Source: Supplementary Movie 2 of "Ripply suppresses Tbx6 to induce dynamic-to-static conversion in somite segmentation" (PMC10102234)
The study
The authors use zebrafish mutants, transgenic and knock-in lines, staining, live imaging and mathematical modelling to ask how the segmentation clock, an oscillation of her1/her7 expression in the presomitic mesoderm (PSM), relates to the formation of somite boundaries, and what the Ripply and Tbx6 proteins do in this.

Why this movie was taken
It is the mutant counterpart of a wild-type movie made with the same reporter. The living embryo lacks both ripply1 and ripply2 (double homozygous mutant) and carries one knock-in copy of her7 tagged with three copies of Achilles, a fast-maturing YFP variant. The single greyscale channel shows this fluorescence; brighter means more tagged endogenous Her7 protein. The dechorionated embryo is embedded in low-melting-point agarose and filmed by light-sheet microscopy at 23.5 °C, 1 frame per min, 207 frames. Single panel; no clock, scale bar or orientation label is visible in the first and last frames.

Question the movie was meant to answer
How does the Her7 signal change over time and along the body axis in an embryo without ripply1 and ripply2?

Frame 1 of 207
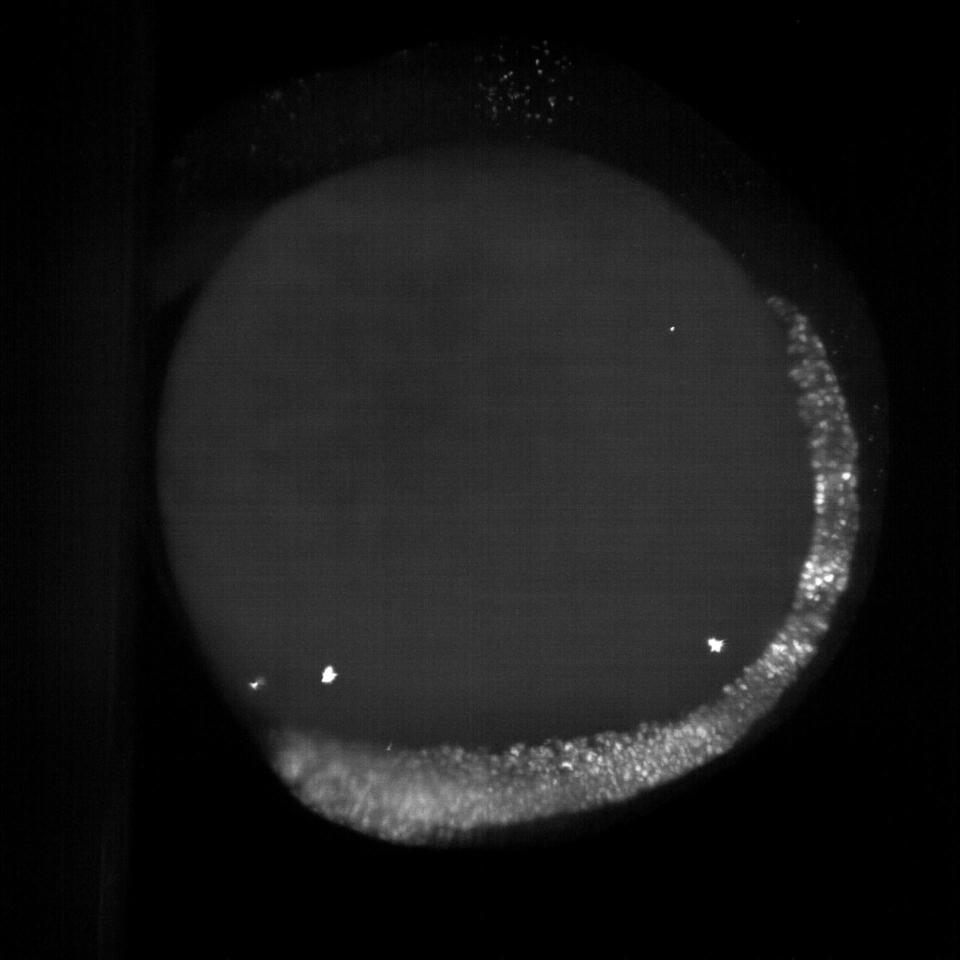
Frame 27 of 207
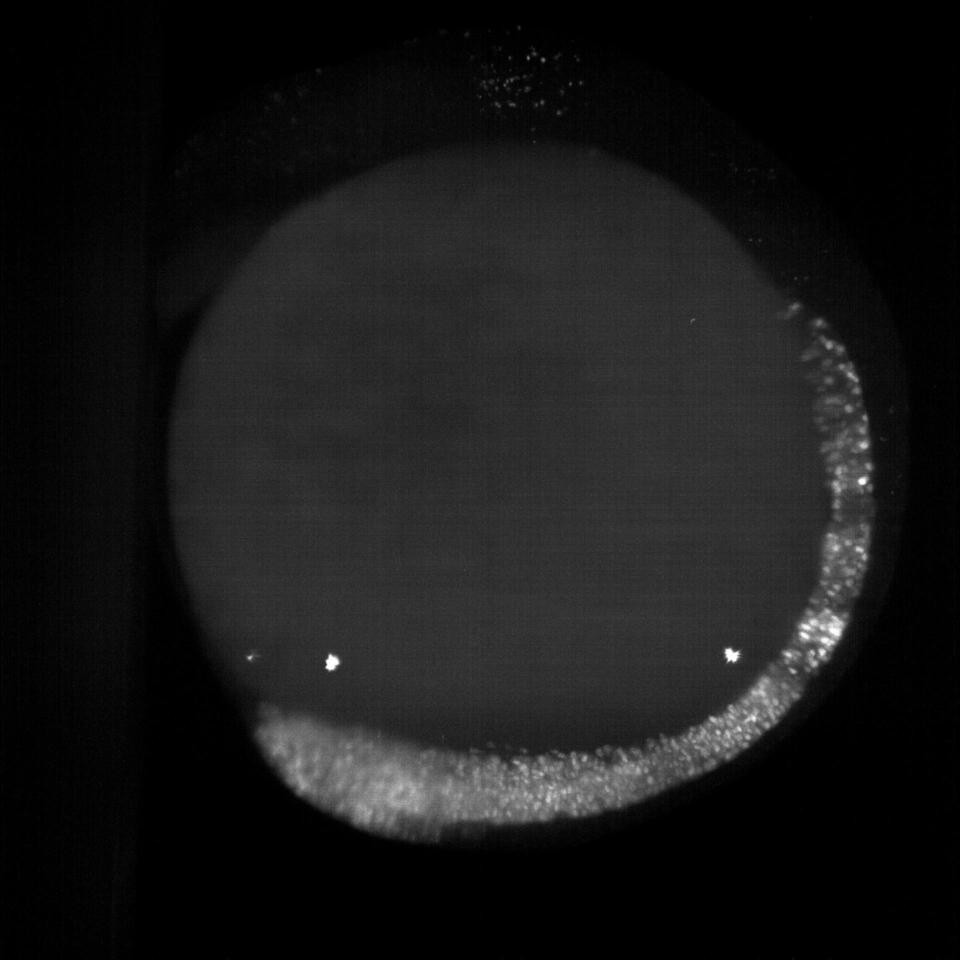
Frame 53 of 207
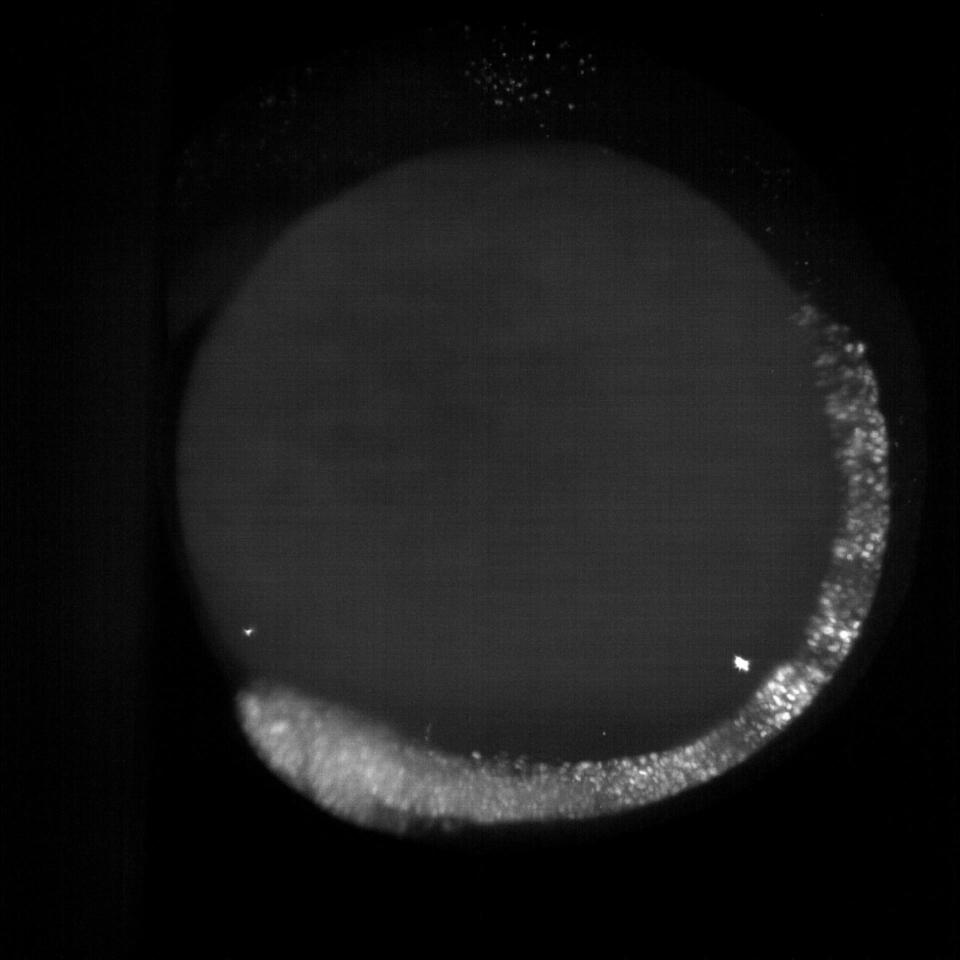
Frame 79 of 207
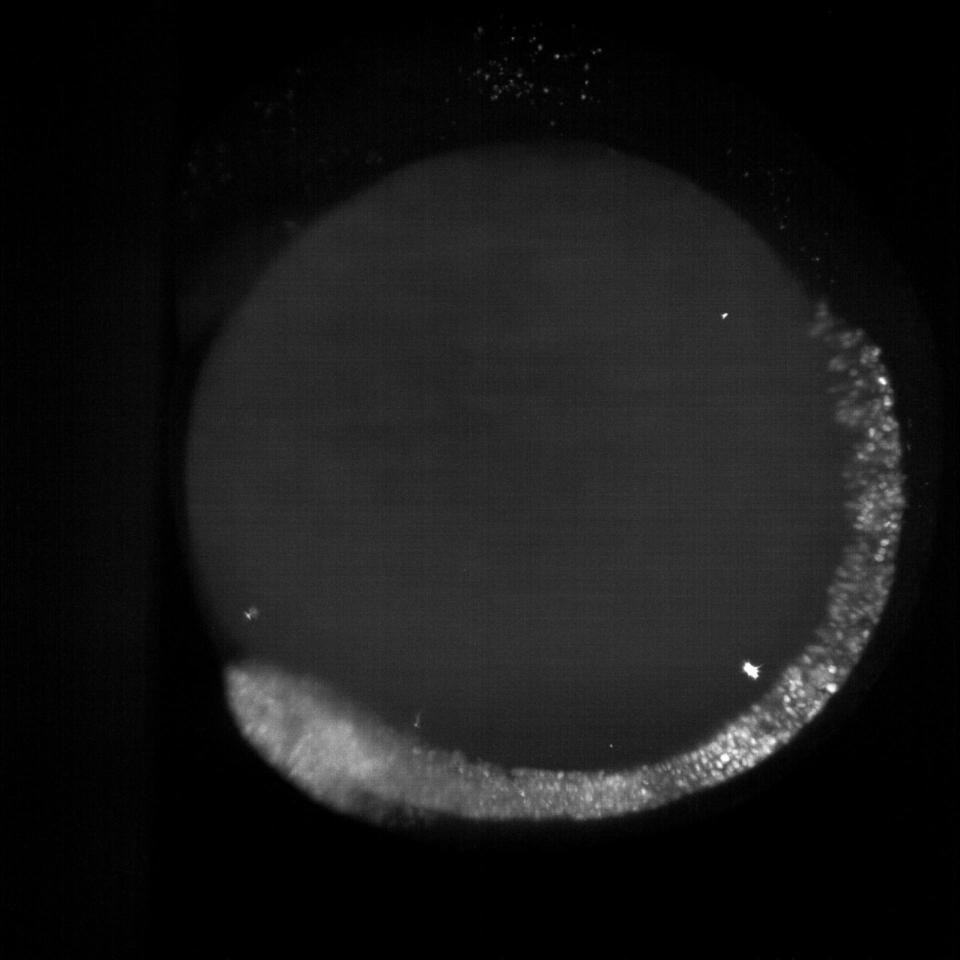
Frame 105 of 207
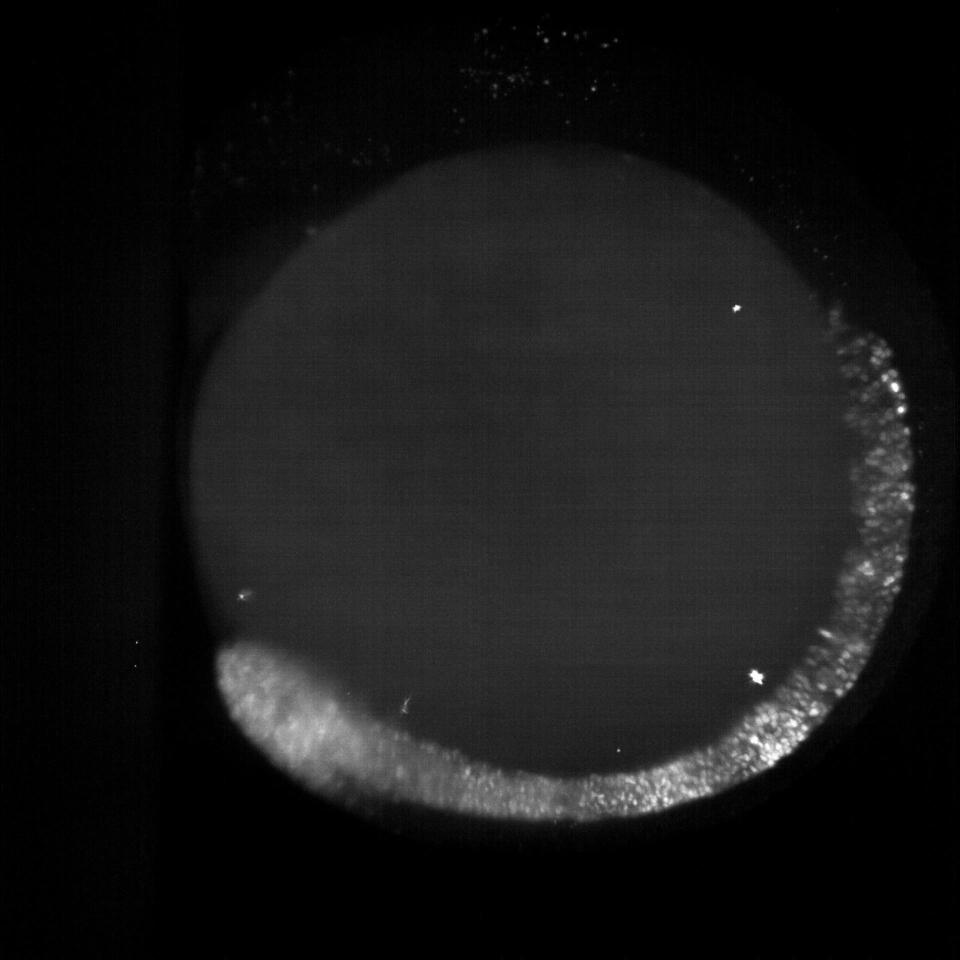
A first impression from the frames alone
Anterior tissue cycles at a near-constant slow period, about twice the tailbud's, instead of slowing to a stop. Seen: tissue that held the brightest band at frame 1 is low near 55 and peaks again near 94. Tissue near the front peaks near 50, is low near 95 and peaks again near 140 at similar height. The tailbud pulses about every 40 min. Established: in wild type the period lengthens anteriorly and then oscillation stops. Inference: without Ripplys the period may level off near a second stable value of about 80-90 min. This could reflect a slower Tbx6-driven delay loop, or coincidence. Two peaks per place cannot prove a plateau or a 2:1 ratio.

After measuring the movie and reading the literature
Without Ripply, old tissue keeps cycling, but slowly
In one zebrafish embryo lacking both Ripply genes, tissue that should have stopped its segmentation clock keeps cycling at roughly 85-90 minutes, about twice the tailbud period, and older tissue is no slower than younger tissue there, although no single piece of tissue was seen through two such slow cycles.

First, what could not be tested. A plateau means the same tissue showing two successive slow cycles. None of 12 front positions did so in 207 min, and there is one mutant movie. The levelling off below is a comparison between tissues of different age.

In a normal zebrafish embryo, cells leaving the tailbud cycle ever more slowly and then stop as a somite forms. Ripply causes the stop by removing Tbx6. The source paper shows that without Ripply1 and Ripply2 the Her7 waves run on past that place. The question is how fast this old tissue cycles.

I unwrapped the embryo around its yolk and read Her7 along tissue followed by its texture. Posterior tissue peaks every 38-45 min; intervals then climb smoothly through about 48, 55 and 65 min. In the front tissue, 10 of 12 positions gave an interval and 9 of 11 intervals are 77-92 min; the others are 57 and 105. Toward the oldest tissue there is no further trend (slope 0.05 min per degree, interval spanning zero, against -0.40 further back), where a straight ramp would reach 115 min. One front interval of 157 min fell outside the fit. The reader's times hold, except that the tissue peaking near frame 94 last peaked at frame 25, not frame 1.

Wild type climbs similarly, then goes dark; its anterior intervals are 49-69 min. The simple reading is that Ripply loss removes the stop and leaves the slowing.

Several results count against a steady period. At all three front-edge positions with two intervals, the second is longer. Long periods are under-sampled (105 min caught in 61% of control traces, 125 min in 34%). Patch intervals match noise, and the band rhythm is weak between 8 and 40 degrees, though clear at the far front. Peak height falls by a third at 20-40 degrees. I could not prove that the same nuclei fire twice. Front tissue also comes from earlier segments, which may simply slow less.

The paper plots these waves in a tailbud-aligned kymograph, which hides the period a cell feels. Its model slows about 1.4-fold and makes period nearly independent of Tbx6, so a 2.1-fold slowing does not follow from it. Wild-type theory at this temperature already allows almost threefold slowing before arrest, so doubling is ordinary. What I did not find in print is slow cycling that stops slowing. Its cause, a separate Tbx6 loop and a 2:1 rule are untested. Labelled nuclei followed for six hours in several mutants would decide.

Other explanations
1. The period goes on lengthening slowly, hidden by the short movie: about 0.25. For: 3 of 3 front-edge positions lengthen, one 157 min interval, under-sampling above about 105 min. Against: no lengthening toward the oldest tissue, where 115 min was expected and most intervals are 77-94.
2. Cohort effect: front tissue comes from earlier segments, which may have slowed less, so different cohorts only look like a plateau: about 0.2. Nothing in this movie excludes it; it needs longer tracking.
3. Group peaks made by different cells each firing once: about 0.1. For: texture correlation falls to about 0.15 by 60 min and barely returns (5-20 deg only, 0.15 to 0.20). Against: first and second patch peak times correlate, rho 0.55-0.69 in three of four regions (0.18, not significant, in the fourth), though detector spacing and local tissue phase could also give this.
4. Motion, bleaching or focus artefact: below 0.05 for the rhythm; rotation may explain rising heights at the far front.
5. Tbx6 level setting the slow period: below 0.05 if the paper's model holds, since its period hardly depends on Tbx6 (Supp. Fig. 17).

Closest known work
Nearest: PMC10102234 (source, opened), same mutant and reporter: persistent waves are theirs. Left as new: the period in tissue coordinates (about twice the tailbud's), and the absence of further slowing toward older tissue.
PMC11643631 (Rohde 2024, opened in part): wild-type cells slow cycle by cycle (79% of successive cycles in the embryo) and then stop; suggests Ripply may set the stopping threshold; no Ripply mutant in the passages read.
PMC5497808 (Joerg 2015, passages read): fitted at 23.5 C, tailbud 0.15 rad/min (42 min by my arithmetic), anterior frequency 0.34 of that (about 123 min), then a jump to zero. Doubling before arrest is therefore already known; no mutant, no levelling.
PMC4803185 (Webb 2016, passages read): isolated tailbud cells at 26 C cycle at 78.8 +/- 15.3 min, about twice the tissue, without systematic slowing; but in culture with FGF, where general slowing is a caution.
PMC4178057, PMC5953544: seen only as search openings; Tbx6 border regulation by Ripply.

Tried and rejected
First tracking script gave nothing. Texture recurrence to prove the same nuclei refire: inconclusive. Patch intervals as evidence for a period: rejected, noise gives the same median. Patch spectra: broad, power remaining at 100-140 min, limited by the window. Stripe spacing as an independent check: irregular, and unusable without knowing tissue deformation. Travelling-pattern correlation at the front: 0.41 at best, no sharp optimum. Wild-type posterior intervals of 83-90 min and one of 169 were read as missed crests, and so were mutant posterior intervals of 101-132; this is a judgement.

